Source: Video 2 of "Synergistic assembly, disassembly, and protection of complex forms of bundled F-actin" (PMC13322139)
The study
The authors use purified proteins, and separately Drosophila bristle cells, to ask how F-actin bundled by fascin, espin or both is built and taken apart, and how the disassembly factors Mical and cofilin act on it.

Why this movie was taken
It is the cofilin-only test, with no cells and no Mical. Time-lapse TIRF microscopy shows 1 µM actin (20% Alexa488-labelled, shown in yellow) on a coated coverslip; fascin, espin and cofilin are not stated to be labelled here. Three panels, labelled in the frames: left, 0.2 µM fascin; middle, 0.2 µM espin; right, 0.1 µM fascin + 0.1 µM espin. All received 50 nM human cofilin-1 about 60 s before recording began; that delay is included in the printed clock, which runs from 60 to 370 s (2.5 s frame interval). Arrowheads were added by the authors to mark places scored for bundle thickness (white), length (blue) or breaks (cyan). Scale bars 10 µm.

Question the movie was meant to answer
What happens to the actin bundles over time after cofilin is added, and does it depend on which bundling protein or proteins are present?

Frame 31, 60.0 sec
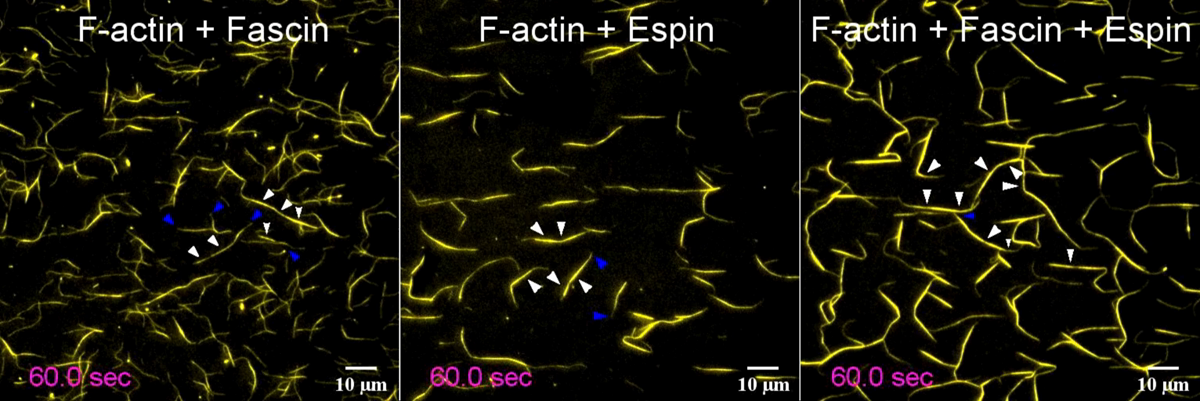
This is a purified system of actin filaments held side by side by crosslinkers, with cofilin added. In Drosophila bristles, fascin and espin together build the bundles that support the growing shaft. Cofilin prefers aged, ADP-bound actin; it binds cooperatively, changes the filament's twist, and promotes severing where decorated and bare stretches meet. Crosslinks could hinder that twist change or block binding, although other work with fascin bundles has reported both faster and slower severing. The experiment asks whether 50 nM cofilin alone thins, shortens or breaks bundles, and whether the crosslinker matters.

About a minute after cofilin was added, bundles are intact in all three mixes. Labelled actin reports roughly how many filaments lie together. With fascin, actin forms a crowded mesh of mostly thin, curving filaments and slender bundles. Espin gives sparser, brighter bundles, and in the close-up several fade toward their ends, where probably fewer filaments overlap. With both, bundles are bright, long and often joined at angles into an open network. The few gaps along espin bundles could be early breaks or simply separate bundles lying end to end. Without a pre-cofilin frame, these differences more safely reflect assembly than cofilin action.

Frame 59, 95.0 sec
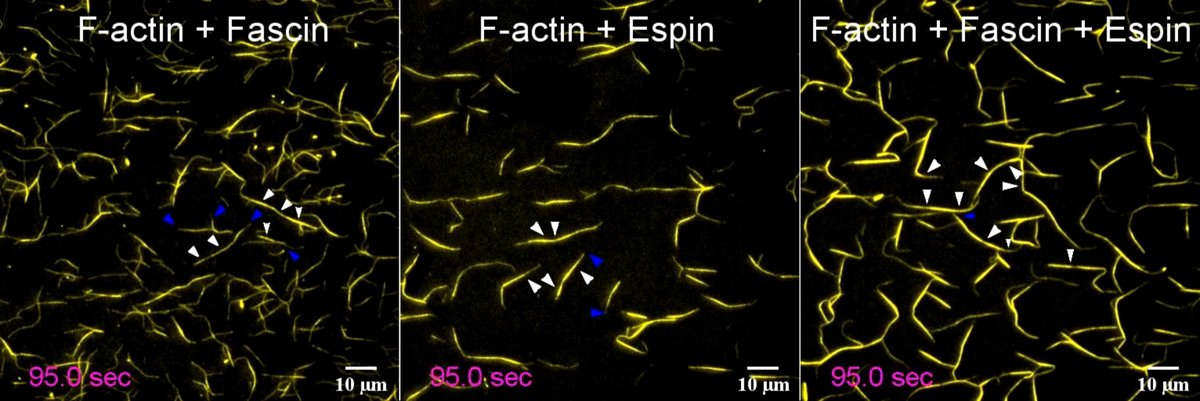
The bundle cores are holding up under cofilin, while some thin or bent parts of the espin bundles come apart. One hooked espin bundle sheds a thin strand from its forked tail between about 80 and 87 s, and in the same few seconds its hook separates from the straight part at the bend. Both pieces stay bright and close by, so this is a parting at one site, not loss from an end. Cofilin may be severing where few filaments share the load or where bending adds strain. However, these could also be separate bundles that only overlapped and slipped apart, and cofilin itself is not seen.

The espin image stamped 95 s is probably out of sequence: its forked tip and loose pieces are absent at both 92.5 and 97.5 s, when the neighbouring bundle still carries its thin tail. It should not be read as a burst of breakage.

The espin bundles marked for thickness and length change little, and the angled fascin-plus-espin network is steady. The fascin mesh has lost only a few of its faintest filaments. So about 95 s of 50 nM cofilin causes no general thinning or shortening in any mix, and the few espin partings are weak evidence for a crosslinker difference, since looser surface attachment could also explain them.

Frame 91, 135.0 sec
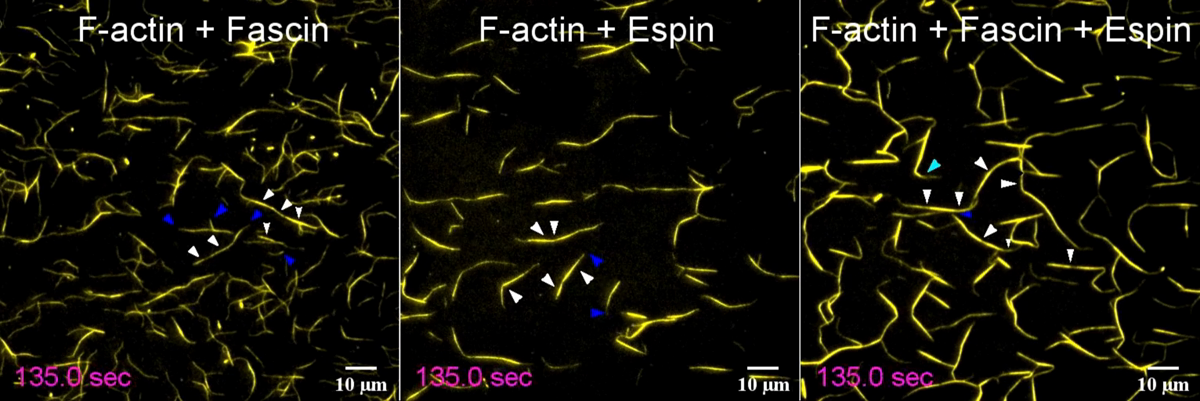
Cofilin is still not dismantling the bundles as a whole: after about 75 s of recording, the marked bundles keep nearly the same length and brightness in all three mixes. Away from them, the total length of detectable actin is down by roughly 10 to 20%, most in fascin, so thin filaments are going first, although bleaching could hide some that remain.

The change is local and clearest with espin. The faint link beyond the end of a short, bright bundle, scored as a break from 97.5 s, opens a clear gap by about 120 s. The freed link is not lost: it pivots with a second loose strand beside the old tip and is still there at 135 s. This fits severing of a thin segment with few crosslinked neighbours, but slippage at an overlap would look similar.

Espin pieces also re-contact. The strand shed earlier from the forked tail swings back to that bundle's tip at about 110 s, and the tip looks forked again, so not every apparent gap is a lasting cut.

The fascin-plus-espin network is not immune. A faint strand closing one of its loops parts at about 100 s and its two ends draw back, and a break is scored at another bundle's bend from 132.5 s, where no gap is yet clear.

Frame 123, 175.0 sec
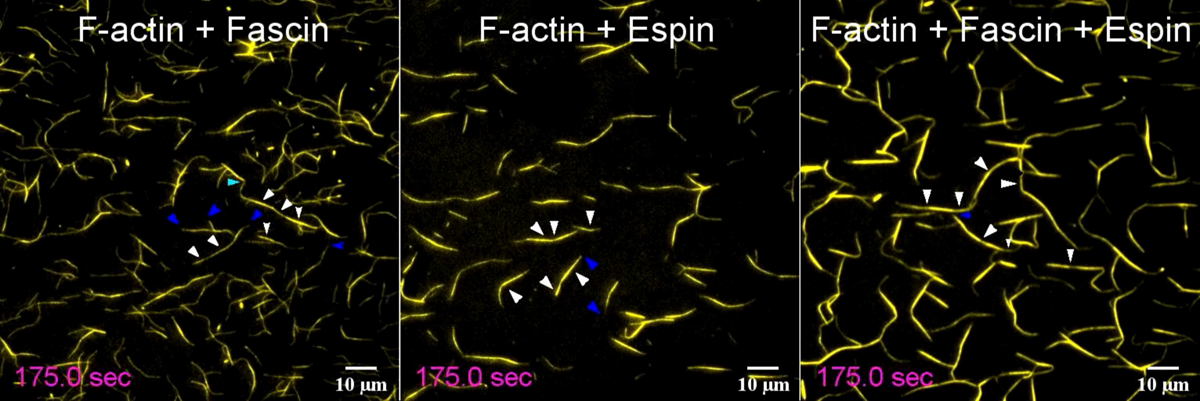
Cofilin's likely effect is still mostly at thin ends and bends, and both espin and the mixture now give clear examples. A bent espin bundle keeps its bright core, but its faint tapering tail thins near the scored site by about 147 s. A short piece lies detached beyond the new tip at 155 to 160 s and then leaves, so the bundle ends shorter. That order, a gap first and then a freed fragment, fits severing where few crosslinked filaments remain better than gradual loss of subunits from the end.

The fascin-plus-espin break scored at a bend now opens: between 137.5 and 145 s the thick arm's bent tip swings away from its faint continuation, leaving a lasting gap. Release of the bend as it parts suggests stored strain.

The long espin bundle in the centre behaves differently: its right end kinks and lies offset from about 167 s. The same place looked offset at 60 to 70 s and again near 110 to 120 s, so this is probably an overlap of two bundles that slips and realigns, not a new cut. A side branch also lets go of another long espin bundle by about 167 s.

Fascin bundles gain a scored break on a thin link by 160 s, but the link still looks joined. Thick cores persist in all three mixes.

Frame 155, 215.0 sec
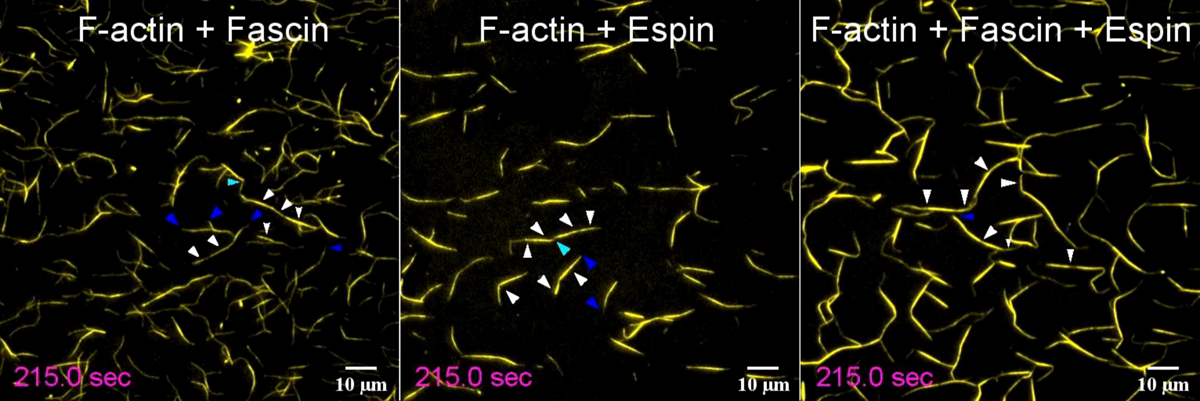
Espin bundles can now part along a bright stretch, not only in thin tails, which extends the earlier pattern. The bent central bundle is continuous at 187.5 s, is scored as a break at its bend from 190 s, and by 200 to 215 s is two offset pieces. Both halves stay bright and together span about the original length, so this is a cut or separation at one site, not shortening from the ends. Bending strain may have helped cofilin sever there, but two overlapping bundles losing their crosslinks would look much the same. A second long espin bundle parts at its thin middle between about 190 and 202 s, and again both halves stay in place.

Espin probably also rejoins loose pieces. The central bundle's right end, offset since 167 s, is back in line by about 190 to 200 s. A faint fragment drifts up to the opposite tip and from about 210 s stays attached there at an angle.

The thick fascin and fascin-plus-espin bundles barely change over these 40 s, but the fascin mesh keeps losing thin filaments: about a third of its detectable length has gone since 60 s, against roughly 15% in the other two mixes. Bleaching may add to that figure. Cofilin alone still produces sparse breaks and slow thinning-out of the weakest parts, not collapse.

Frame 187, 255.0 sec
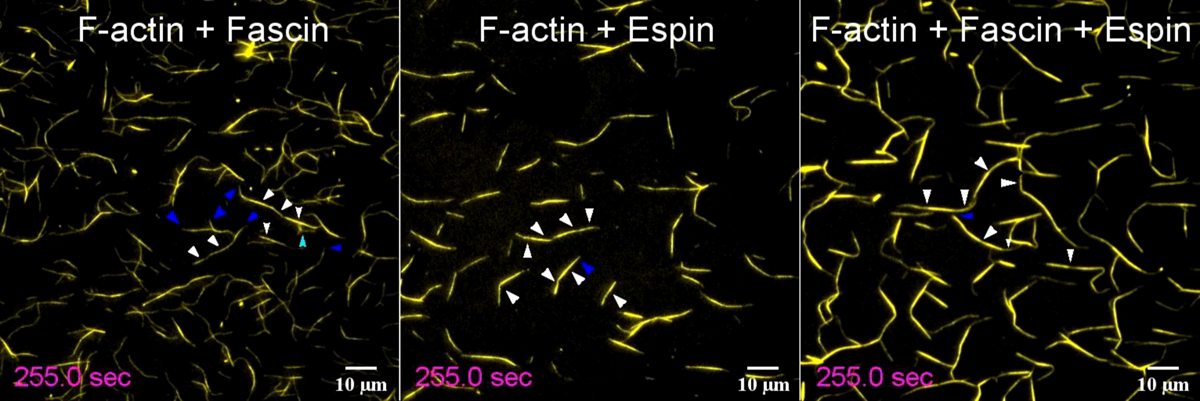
More bundles come apart at bends, where a curved bundle becomes straighter pieces. With espin, the slender S-shaped bundle is continuous at 220 s, kinks by about 227 s and is split by 235 s, with both pieces staying close and keeping most of their length. The fragment attached at the central bundle's left tip pulls away by 235 s, stays apart, and the tip it left straightens. A tight hook on a thick espin cluster springs open between 230 and 232.5 s, though its arm stays in contact. Such straightening would release bending strain, which may have favoured cofilin severing, but overlapping bundles losing their crosslinks could also spring apart. The central break persists, with its halves offset and no rapid loss from the new ends.

Fascin now shows its clearest break: the thin curved link scored since 160 s holds until 240 s and is open by 242.5 s, leaving a gap of a few micrometres between two thick bundles. So scoring a weak site came well before visible parting. Another break is scored on a short spur of the same bundle at 252.5 s, without a clear gap. The fascin-plus-espin network shows no clear new opening.

Bright cores persist in all three mixes, so visible damage is still mainly breakage and loss of thin parts.

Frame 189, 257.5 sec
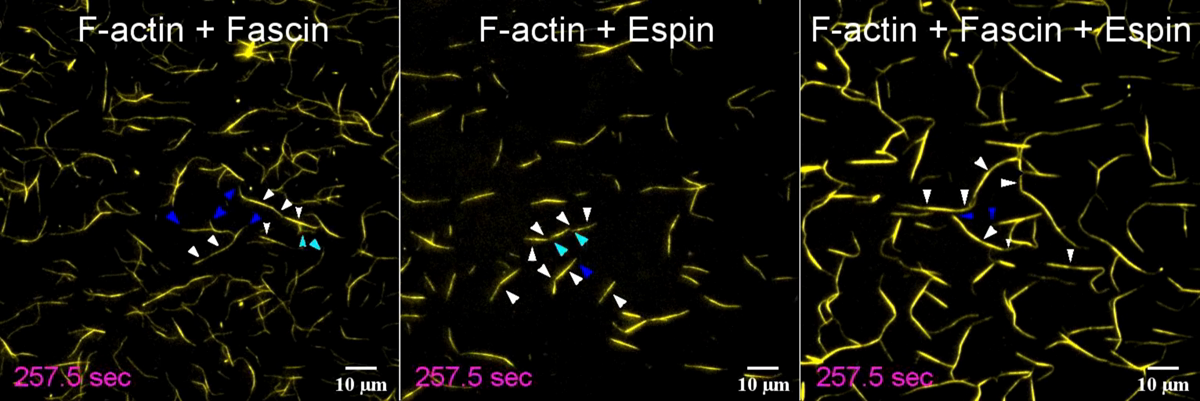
The bundles do not change detectably in these 2.5 s. Fascin and fascin-plus-espin bundles look as they did at 255 s: the fascin link that opened at 242.5 s stays open, and one more fascin break is scored at the end of a thin curved bundle without a clear new gap.

The espin field seems to jump: the central bundle appears cut twice and shorter, its neighbours bend differently and many bundles look dim. This is almost certainly not an event at 257.5 s. The whole field shifts and changes in one step and is back at 260 s, with fragments and bends as they were at 255 s, while the other two mixes run on smoothly. Loose pieces could not all diffuse away, return and re-bundle in the same places within 5 s, so the espin image here is out of sequence and belongs to a later moment. The real espin state remains the one at 255 s: one lasting break in the central bundle, with bright halves lying offset. Nothing here measures how fast cofilin cuts a bundle.

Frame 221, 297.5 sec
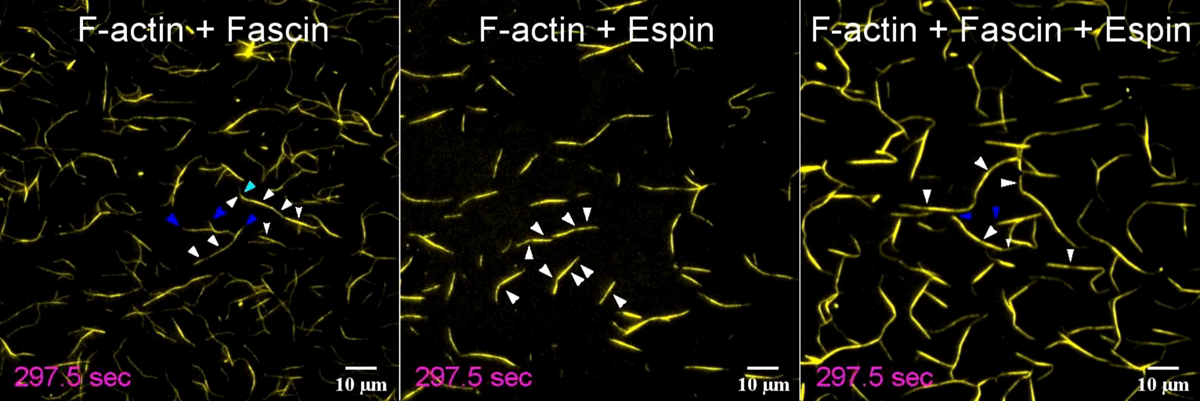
Espin bundles mostly hold together over these 40 s. The central bundle's right half is continuous and bright, and the bent bundles below keep their shape, so most crosslinked segments resist cofilin for long stretches between breaks.

The older central break remains: the two halves sit end to end, offset, with a small gap that opens and closes. Neither half visibly shortens from the new ends, so cutting does not lead to rapid unravelling. Crosslinks along each half may hold filaments whose ends have been freed. The faint fragment that left this bundle's left tip swivels beside it, probably tethered by a few espin crosslinks or held on the surface.

Fascin gains scored breaks from about 285 to 297.5 s, one on a thin curved bundle and one on the short curved stub at the upper end of the marked bundle, left when its link opened. No new gap is clearly resolved at either. The fascin-plus-espin network shows little change. Cofilin alone still leaves the thick cores standing in all three mixes, while the faintest filaments, especially in fascin, continue to thin out slowly.

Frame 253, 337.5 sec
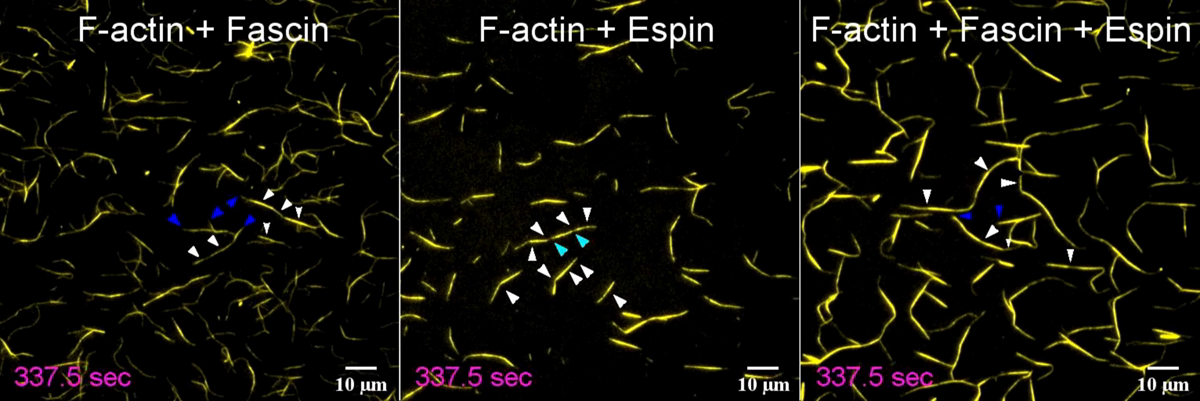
The central espin bundle is probably weakening at particular sites, not wasting along its length. Its two halves swing into a nearly straight line by about 317 s, yet a narrow gap remains at the older break, scored again from about 312 s. A second break is scored on the right half by 330 s, where only a faint notch shows. Cofilin may have cut some filaments there while espin holds the pieces in register, though bundles joined end to end would look similar.

The bent espin bundle at its left turns from a smooth curve at 297.5 s into two straighter arms meeting at a kink by about 312 s, possibly a hinge where fewer filaments remain continuous, but it does not separate.

Fascin loses a bundle end: the curved stub at the upper end of the marked bundle, scored as a break until 302.5 s, is gone by 305 s, taking about 3 µm in one step. The site is then scored for length. Loss that abrupt fits severing or detachment better than subunit loss. Scores at a narrow part of the same bundle at 307.5 and 322.5 s show no clear gap.

The fascin-plus-espin network also gives way at a thin point: a faint looped link between two thick bundles parts at about 312 s. Thick cores persist in all mixes.

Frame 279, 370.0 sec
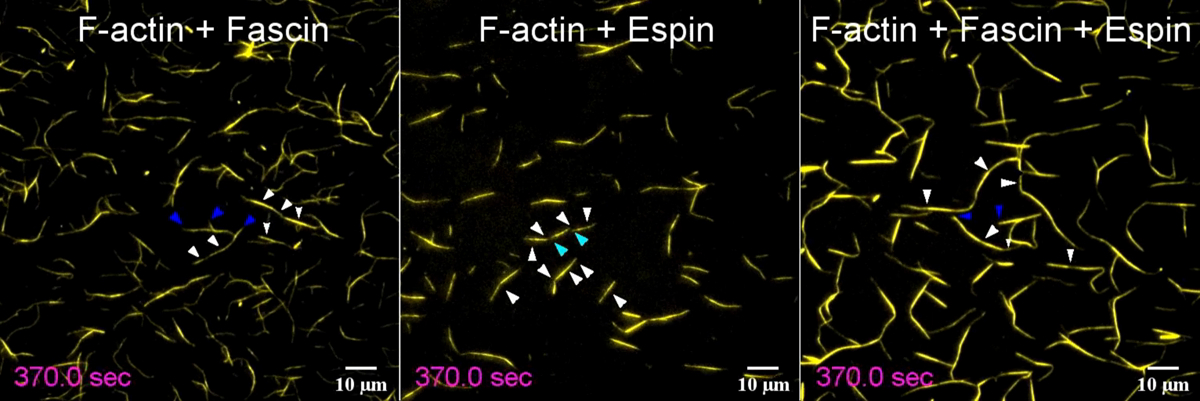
Espin bundles lose another thin end while their cores persist, and here the order is visible. The central bundle's faint left tail kinks at about 342 to 345 s, narrows where a break is scored at 347.5 s, lies beyond a gap at 350 s, and by 352.5 s has swung off as a free piece several micrometres long. It then rotates close by. A gap first and an intact fragment afterwards fits cofilin severing where few crosslinked filaments remain, not subunit loss, though release of an overlapping thin bundle is possible. The new tip holds its position. The older central break remains, and the right half looks more clearly interrupted at its weak site, although the espin field blurs after about 357 s, so its dimming there is not evidence of thinning. The kinked bundles stay hinged.

Fascin bundles change little in this interval. In the mixture, the curved part of the link that opened earlier is lost by 370 s.

Over the recording, 50 nM cofilin alone produces local breaks, end losses and slow disappearance of thin parts, not collapse. Just before the blur, detectable actin length had fallen by about half with fascin, 40% with espin and 25 to 30% in the mixture, while the brightest cores dimmed by only 10 to 15%. The mixture lost least, but without a no-cofilin control, bleaching, spontaneous breakage and slipping could contribute.

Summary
Fascin and espin crosslink actin filaments into bundles. Cofilin binds filaments, alters their twist and can sever them, but a bundle parts only when enough neighbouring filaments fail at about the same level. At 60 s, fascin holds a crowded mesh of slender bundles, espin sparser bright bundles, and the mixture an angled, joined network. Thin parts go first: an espin hook and tail strand part by 87 s, a strand closing a mixed-network loop by about 100 s, and a mixed bundle's bend opens at 137 to 145 s. Between 190 and 235 s espin bundles split at bends and along shafts into bright pieces that stay nearby. A fascin link opens at 242.5 s, and a fascin bundle loses about 3 µm of its end at 305 s. By 355 s, detectable actin length has fallen by about half with fascin, 40% with espin and 25 to 30% in the mixture, while the brightest cores have dimmed by only 10 to 15%. The system therefore fragments and thins out slowly, without collapsing. Two espin images, stamped 95 and 257.5 s, are out of sequence and are not evidence of sudden breakage and recovery.

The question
The movie answers partly. After cofilin, all three mixes lose thin parts and connections while thick bundles persist. Individual breaks are easiest to follow with espin; fascin loses most of its fine mesh; the mixture keeps the most but is not immune. In the same paper's movie with Mical plus cofilin, detectable length falls by about 45% (fascin), 65% (espin) and 45% (mixture) in 105 s, against 10% or less here over the same time, so cofilin alone is a weak disassembler at this dose. Slow action fits earlier work, in which fascin bundles of about ten filaments broke some 40-fold more slowly than single filaments under 200 nM cofilin (PMC10949937). Crosslinker dependence is suggestive only: starting thickness and density differ, each mix has one field, and no cofilin-free control is shown, so detachment, slipping, bleaching or light damage could contribute.

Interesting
1. Bundles often part at bends, leaving straighter pieces (mixture by 145 s, espin by 235 s). Bending strain may favour cofilin severing, or overlapping bundles may spring apart. Moderately sure of the pattern, unsure of the cause. Test: bend bundles by flow or micropatterns, with and without labelled cofilin.

2. The new ends at the central espin break do not visibly recede from about 200 to 297.5 s, and this bundle's left tail leaves as an intact piece only after a gap forms (347.5 to 352.5 s). Crosslinks may hold cut filaments in place, so severing need not lead to quick depolymerisation. Fairly sure for this bundle. Test: track many cut ends while varying espin, capping protein and free actin.

3. Some espin pieces re-contact: a shed strand returns to its bundle's tip near 110 s, a fragment joins the central bundle at about 210 s and leaves by 235 s, and that bundle's right end slips out of line and back several times before 200 s. Espin may re-link fragments and mask cuts. Low to moderate confidence, since overlap looks similar. Test: mix two differently labelled bundle populations, and wash out free espin.

